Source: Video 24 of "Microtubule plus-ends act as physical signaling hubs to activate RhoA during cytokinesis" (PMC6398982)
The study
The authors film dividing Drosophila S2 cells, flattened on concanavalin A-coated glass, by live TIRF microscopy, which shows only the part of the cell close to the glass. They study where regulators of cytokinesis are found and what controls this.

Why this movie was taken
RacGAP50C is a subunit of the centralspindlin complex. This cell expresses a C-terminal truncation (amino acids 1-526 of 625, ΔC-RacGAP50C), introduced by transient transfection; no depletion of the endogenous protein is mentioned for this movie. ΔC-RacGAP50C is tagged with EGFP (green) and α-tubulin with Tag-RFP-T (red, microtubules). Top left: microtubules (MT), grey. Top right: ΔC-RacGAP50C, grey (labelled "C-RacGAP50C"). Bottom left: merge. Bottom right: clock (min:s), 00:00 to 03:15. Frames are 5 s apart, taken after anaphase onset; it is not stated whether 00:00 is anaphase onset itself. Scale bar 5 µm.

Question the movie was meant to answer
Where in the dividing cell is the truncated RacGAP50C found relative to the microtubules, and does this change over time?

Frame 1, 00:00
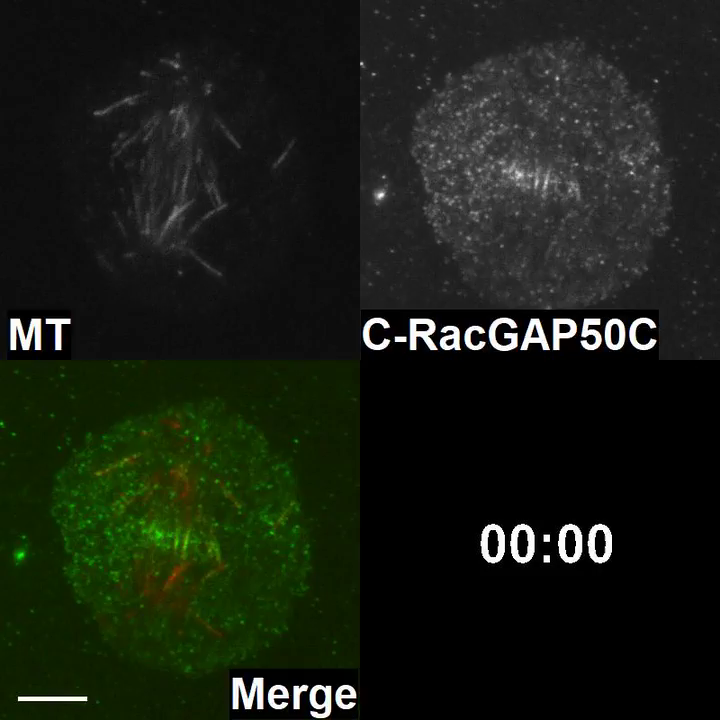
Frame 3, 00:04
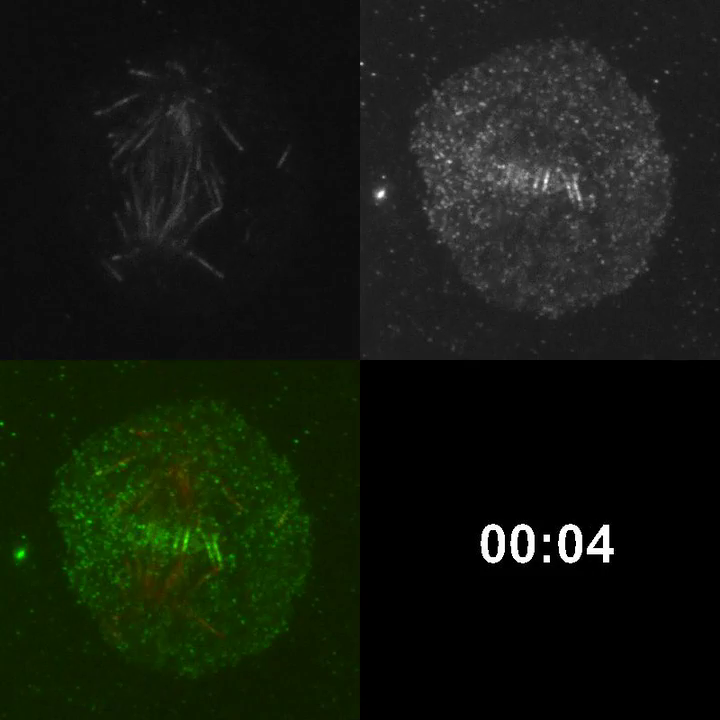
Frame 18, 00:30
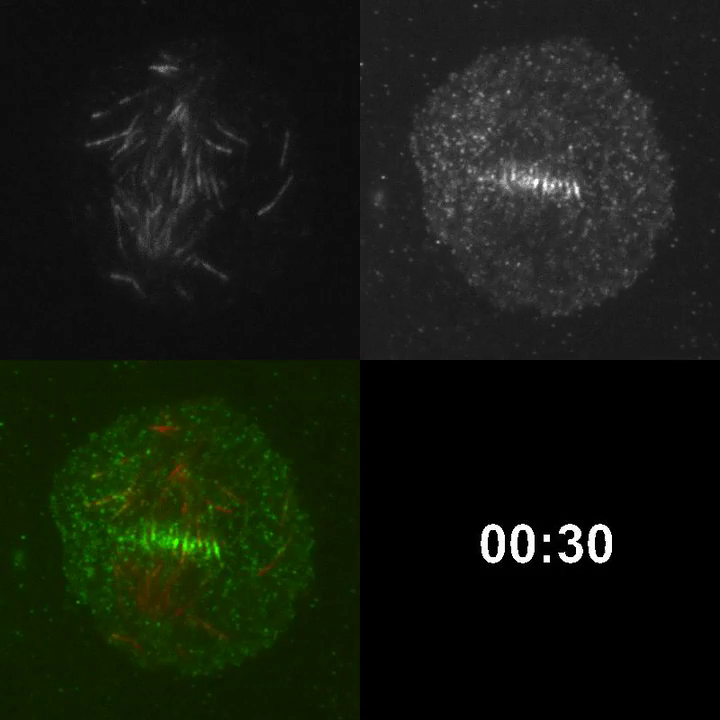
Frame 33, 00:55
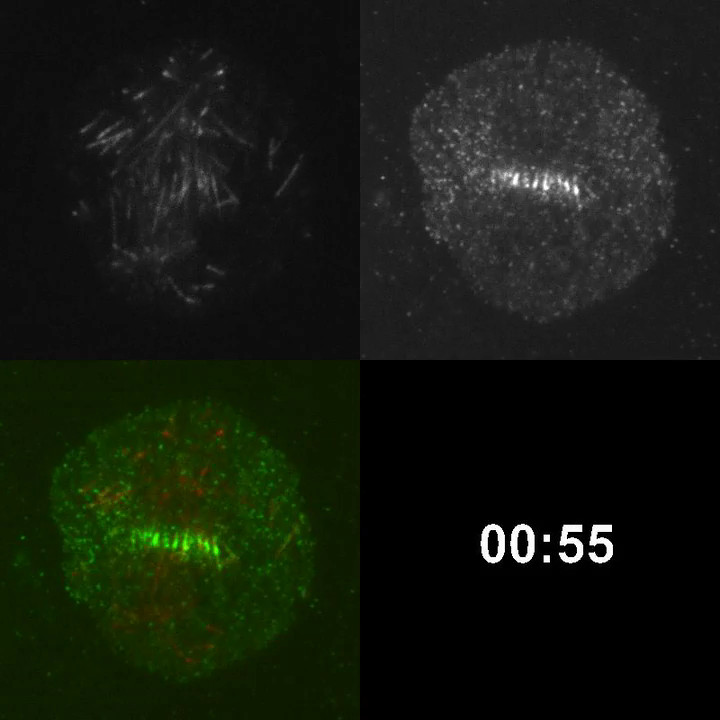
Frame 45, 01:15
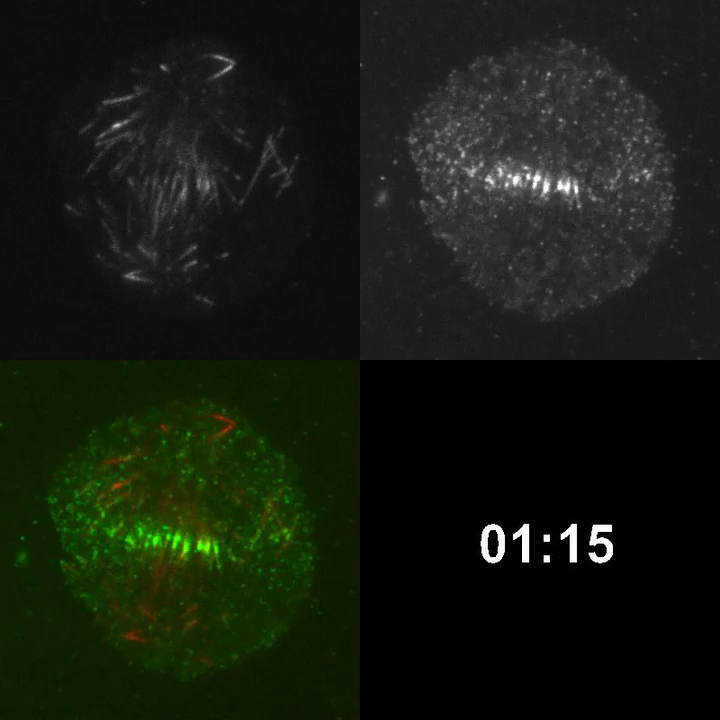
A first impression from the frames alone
The truncated centralspindlin loads the midzone strongly but forms no lasting tip clusters. Seen: ΔC-RacGAP50C builds a bright row of rods on interpolar bundles by 00:30 and keeps it to 03:15. Growing, shrinking and cortex-touching astral microtubules never carry a sustained bright end. When astral microtubules are labelled, the signal lies along the shaft. My earlier comparison found about 6% of measurable microtubules with one end more than twice as bright as the shaft here, against about 40% in the study's full-length movie. Inference: midzone targeting and tip loading use different parts of RacGAP50C, with the last 99 residues (or an activity they support, such as EB1 association or clustering) needed only at tips. Endogenous RacGAP50C probably present could supply midzone targeting through co-assembly, yet it does not rescue tips, which would suggest that tip loading needs the tail on most copies. Limits: one cell, unknown expression level, 5 s sampling.

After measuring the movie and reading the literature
Truncated cytokinesis protein misses microtubule tips, keeps midzone
A version of the division protein RacGAP50C lacking its last 99 amino acids still gathers where microtubules overlap in the cell middle but collects far less at the tips of other microtubules, which is what the source paper reports.

During cytokinesis in fly S2 cells centralspindlin sits at the midzone, where antiparallel microtubules overlap, and at the plus ends of astral microtubules. Does RacGAP50C without its last 99 residues lose one and keep the other?

What cannot be tested comes first. There is one ΔC cell, no EB1 marker, and no view of the unlabelled endogenous protein. Cause and any failure of endogenous rescue are therefore inference.

What is seen supports the first reader. After removing repeats the movie has 40 acquired frames. The midzone row is present at 00:00, peaks near 02:00-02:15 and persists. Along ΔC microtubules the signal is low and flat and falls at the outer end (end minus shaft -0.06), while full-length RacGAP50C and MKLP1 rise to a peak (+0.85, +1.16). Bright ends number 20 of 782 for ΔC and 180 of 559 for full-length; those lasting three frames number 1 and 60.

The loss is not shown to be complete. ΔC ends exceed shifted controls (38 of 3232, p=0.007), although not the inner ends of the same microtubules (14 of 782, p=0.39). Most of the residue is equatorial, beside the midzone. Injected spots show that full-sized clusters would have been found, but weak ones mostly not. 'Never' should read 'strongly reduced'.

Stage is an unlikely excuse: full-length tips rise within about a minute of spindle break-up in Video 3, and Fig. 1B gives 01:33, well inside the 3:15 filmed here. ΔPTIV behaves like ΔC (9 of 401), and EB1-depleted MKLP1 has no end excess (70 of 788 outer, 78 inner), although that movie is faint.

The best explanation is loss of the putative PT-type EB1-interaction motif at 530-536, with midzone targeting kept by residues 1-526 (75%). Misfolding or lost clustering remains possible. An EB1-ΔC fusion at midzone and tips after endogenous depletion (Fig. 5I) suggests residues 1-526 need little endogenous help at the midzone.

None of this is new. The abstract, Results and Video 24 legend state it; Fig. 5F shows this cell and Fig. 5H plots about 80% of WT cells with tip clusters, 23% for ΔPTIV and about 10% for ΔC, n=20. Full-length protein reaches tips even when the endogenous copy is depleted. In Xenopus a C-terminal SxIP motif does the same, as cited there, and Pav/kinesin-6 carries the complex to the midzone (PMC4838857). My measurements add per-microtubule numbers only.

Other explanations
1. Wrong stage or too short a movie, about 5%. Against: full-length tips in Video 3 rise within about a minute of spindle break-up (clock about 06:00 to 07:00; bright ends 5/87, then 13/63, then 61/151 in successive windows), and Fig. 1B gives 01:33 after anaphase onset. ΔC is filmed for 3:15 with a midzone row from the start and stays at 2-3% early (5/171) and late (7/358). True onset is not given for Video 24.
2. Expression or display scaling hides tips, about 10% as a substantial contributor. For: transient transfection, many diffuse puncta, unknown level; 1-unit spots mostly missed. Against: own-cell normalisation, brightest-1% to cytoplasm 5.6 in ΔC and 6.7-7.0 in full-length, 2-3 unit spots recovered.
3. Misfolding or lost clustering, not lost EB1 contact, about 20%; can coexist. For: no stable mutant lines could be made. Against: small PTIV deletion, retained midzone, EB1-fusion rescue.
4. Midzone ΔC carried by endogenous RacGAP50C, not excluded. Against strict dependence: EB1-ΔC with endogenous RacGAP50C depleted keeps a midzone band (Fig. 5I), but it is a fusion and depletion may be partial.
5. Brief comets missed at 5 s, not excluded; full-length clusters are seen at similar sampling.

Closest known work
PMC6398982 (source, opened in passages and figures): same construct, same cell, same conclusion; it scores cells, I scored microtubules. Left as new: only the per-microtubule numbers.
PMC4838857, Tao et al. 2016 (opened in passages): Drosophila Pav/kinesin-6 brings centralspindlin to the midzone and needs Tum/RacGAP for motility; a 65-residue fragment restores it in vitro. Supports separate midzone targeting; I saw no tip-loading mutant in those passages.
Breznau et al. 2017 (not found in search, not opened; as cited by the source): Xenopus MgcRacGAP tip tracking through a C-terminal SxIP motif.
PMC4552957 and PMC2680334 (search results only, not opened): MgcRacGAP/CYK-4 in RhoA activation and Plk1-directed Ect2 binding.

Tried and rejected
Checked: repeated frames removed; saturation small; chance puncta tested by shifted segments and by the inner end of the same microtubules; sensitivity by injected spots; neighbour cell masked in Video 25; stage compared with Video 3.
Withdrawn: my first wording that ΔC bright ends are 'near chance'; with more shifted controls a small excess appears. Also withdrawn: that EB1 depletion gives a strong negative end-minus-shaft; that field is noisy and the fair statement is no end excess.
Tried to read stage from spindle extent in ΔC (rows 81-247 at start, about 73-280 later): too crude to date anaphase onset.
Not claimed: EB1 binding, dominance over endogenous protein, a new equatorial shaft mechanism.

